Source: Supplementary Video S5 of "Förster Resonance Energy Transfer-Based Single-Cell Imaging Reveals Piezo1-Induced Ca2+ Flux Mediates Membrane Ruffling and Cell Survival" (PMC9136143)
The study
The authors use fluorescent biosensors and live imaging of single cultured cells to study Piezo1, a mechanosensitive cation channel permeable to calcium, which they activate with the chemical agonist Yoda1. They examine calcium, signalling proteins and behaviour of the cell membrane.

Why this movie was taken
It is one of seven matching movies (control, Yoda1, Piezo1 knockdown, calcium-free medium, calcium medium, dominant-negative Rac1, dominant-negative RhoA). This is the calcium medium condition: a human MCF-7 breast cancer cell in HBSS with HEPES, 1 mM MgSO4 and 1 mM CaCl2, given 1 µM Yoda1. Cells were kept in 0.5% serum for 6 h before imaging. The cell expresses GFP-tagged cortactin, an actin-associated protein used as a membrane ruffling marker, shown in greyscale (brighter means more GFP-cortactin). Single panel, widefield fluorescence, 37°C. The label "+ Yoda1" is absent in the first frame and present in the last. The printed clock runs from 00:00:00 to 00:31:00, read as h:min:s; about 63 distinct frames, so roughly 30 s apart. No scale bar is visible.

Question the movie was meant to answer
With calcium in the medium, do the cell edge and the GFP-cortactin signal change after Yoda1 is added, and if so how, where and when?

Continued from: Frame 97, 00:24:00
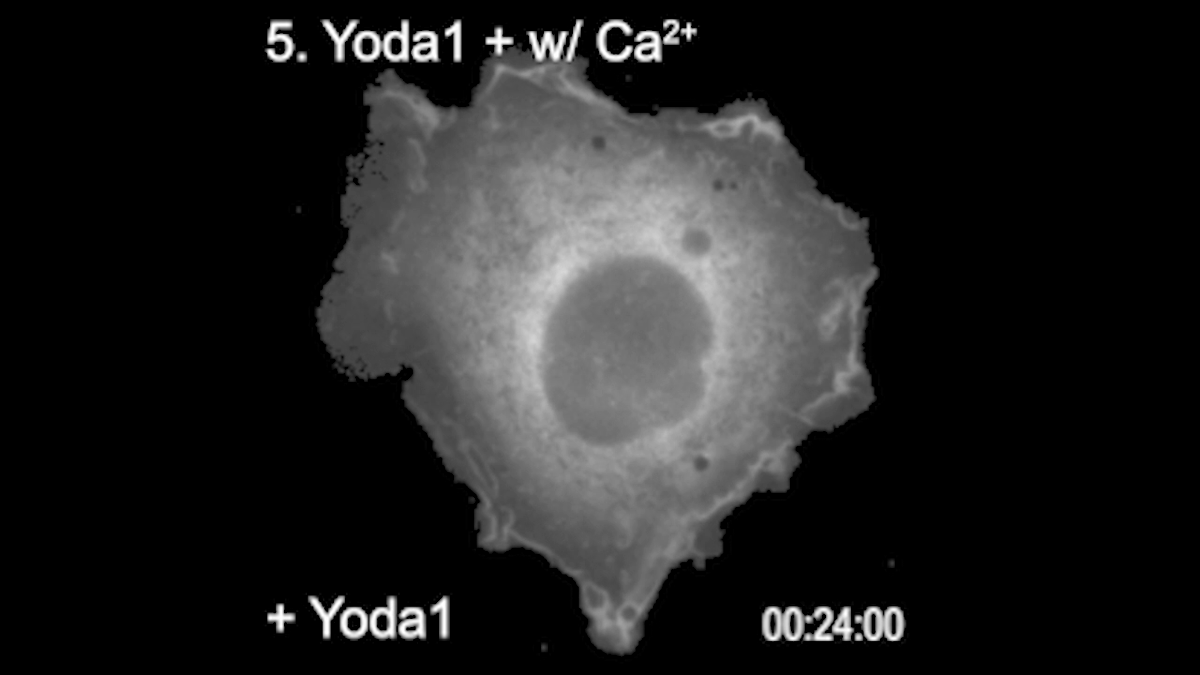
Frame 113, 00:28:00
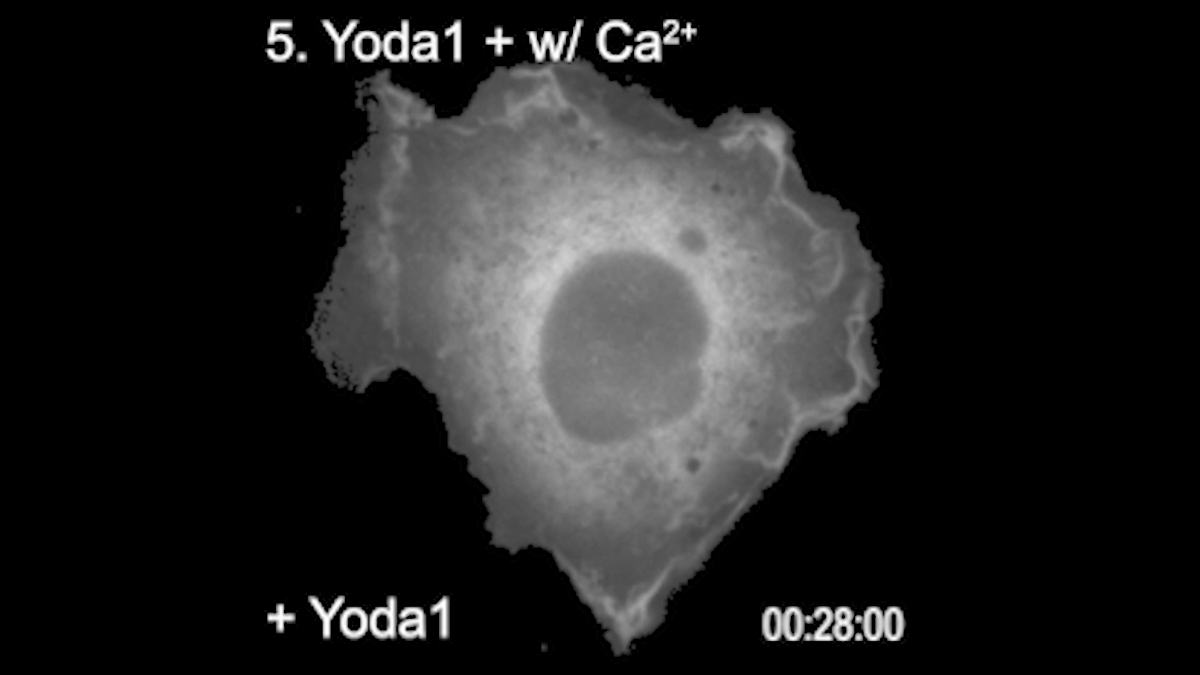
The cell is still cycling between protrusion and ruffling more than 20 minutes after Yoda1, now by stepping its edge outward. At the lower flank, small sheets widen and merge beyond the old cortactin ridge by 25:00. Cortactin then lines the new margin, leaving ladder-like folds behind by 26:00. These break up, another sheet bulges near the tip at 27:00, and the edge is straight by 28:00. Arp2/3 assembly probably restarts at each new front while older networks disassemble; tension between adhesions could straighten the edge.

The hollow behind the shoulder fills similarly, stranding its cortactin arc inside a thin sheet. A sheet also extends between upper corner and shoulder, where a new cortactin-poor pocket lies beneath folds, possibly a forming macropinosome.

The narrow lobe is no longer quiet: scattered streaks join into a long cortactin line set back from its edge, probably a dorsal fold. The flank below it loses ruffles and partly retracts. The compartment near the lower flank persists without obvious further shrinkage.

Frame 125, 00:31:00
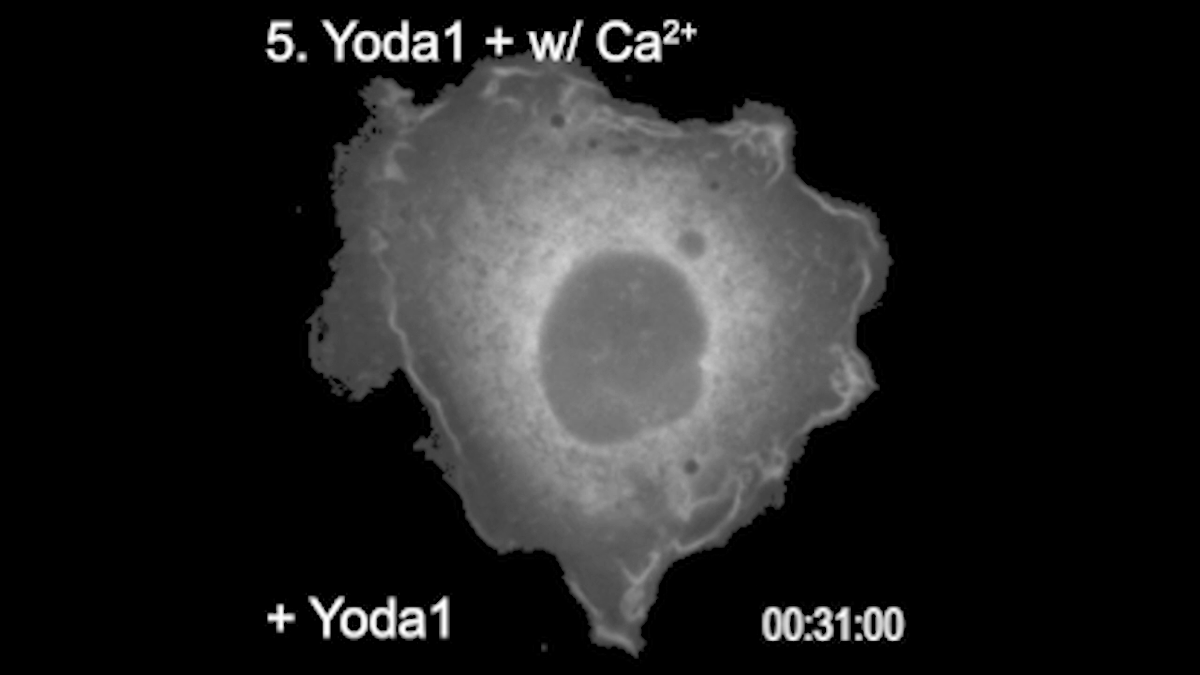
The cell ends the movie still rebuilding its margin, about 26 minutes after Yoda1 and at its largest, about a third above its resting area, so the response is sustained rather than a single burst. The lower flank stays straight until about 29:00, then releases small sheets; by 30:30 to 31:00 new cortactin lines the front of the largest sheet and joins the older ridge, enclosing a thin, cortactin-poor area that could become another cup. Behind the shoulder, the stranded arc breaks up, with fragments left at 30:00, and by 30:30 cortactin lines the new rounded front, again consistent with Arp2/3 assembly restarting as older networks disassemble.

The flank below the narrow lobe re-extends, and from about 30:00 a cortactin line forms along it, joining the lobe's inner fold. Between upper corner and shoulder, the sheet instead draws back as its folds bunch together. The pocket there sharpens into a small round compartment, strengthening the macropinosome interpretation, though uptake remains unproven.

With calcium outside, Yoda1 is followed within minutes by spreading, then persistent, shifting ruffles. The sister conditions test whether Piezo1, calcium entry and Rac1 are required.

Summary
Piezo1 admits calcium when open, and Yoda1 favours that open state; cortactin binds and stabilises Arp2/3-branched actin, so it marks where the cell builds ruffles. Before Yoda1 (0:00 to 4:30), this MCF-7 cell ruffles only in local bursts, at the shoulder, narrow lobe and lower flank. The label appears at 5:00, and little changes until 6:30. From 7:00 to 7:30 thin sheets spread from about half of the perimeter, and by 9:00 from more than four-fifths, while cortactin-rich folds form around much of the margin. Area is about 24% above rest by 9:30. By 12:30 the folds make meshes, loops and knots. From about 13:30 stretches of margin alternately stall or hollow and protrude again (refilling by 18:00 to 20:00, angular by 24:00), while the narrow lobe broadens into a wide sheet. At 31:00 area is about a third above rest and cortactin still lines much of the margin. Calcium entry activating Rac1 and Arp2/3, with RhoA-driven contraction at stalls, would explain this, but none of these was measured.

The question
Yes: the edge and cortactin both change after Yoda1. The edge spreads within about two to three minutes (compare 0:00 with 7:30), then cortactin shifts from diffuse signal and a few patches into folds and lines around much of the margin (9:00, 12:30), renewed at shifting sites through 24:00 and 31:00. The narrow lobe broadens with little ruffling and gains long folds only late.

The movie answers when and where clearly for this cell, but cause only partly, because ruffling preceded Yoda1. Four sister movies fit a need for calcium, Piezo1 and Rac1: the control cell's area stays within 1%, the Piezo1-knockdown and dominant-negative Rac1 cells gain about 3% or less without new sheets, and the calcium-free cell grows slowly by about 9% without comparable folds. A Yoda1 cell in the matching movie spreads by almost a fifth, with fewer folds. Each condition is shown by a single small field, so cell-to-cell variation is not excluded; these cells also ruffled less at rest than this one.

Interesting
Small, round, cortactin-poor compartments arise from ruffles. One can be followed from a closed cortactin ring at the shoulder (11:30 to 12:00) to a free round compartment (16:00), which narrows by about 40% by 28:00; another leaves the lower flank after a sheet is enclosed at 14:30 and shrinks by a third between 20:00 and 21:00; a third comes from the upper corner. They are probably macropinosomes. This is notable because Yoda1 inhibits EGF-driven macropinocytosis and Rac1 activation in A431 cells (PMC9012786). Fluorescent dextran uptake, with and without the inhibitor EIPA, would test it. The larger round body beside the nucleus is already there at 0:00, so it is not a product of the response.

The narrow lobe spreads widely with few ruffles (12:30 to 20:00), while other margins fold. Local adhesion or membrane tension may decide whether actin pushes outward or upward. The uncoupling is clear, the cause a guess; imaging paxillin and a tension probe together could test it.

The margin stalls, hollows and refills over several minutes. Alternating Rac1 and RhoA activity, or repeated calcium pulses, could drive this; I am unsure that it is truly periodic. Kymographs of many cells carrying calcium and GTPase sensors would show it.

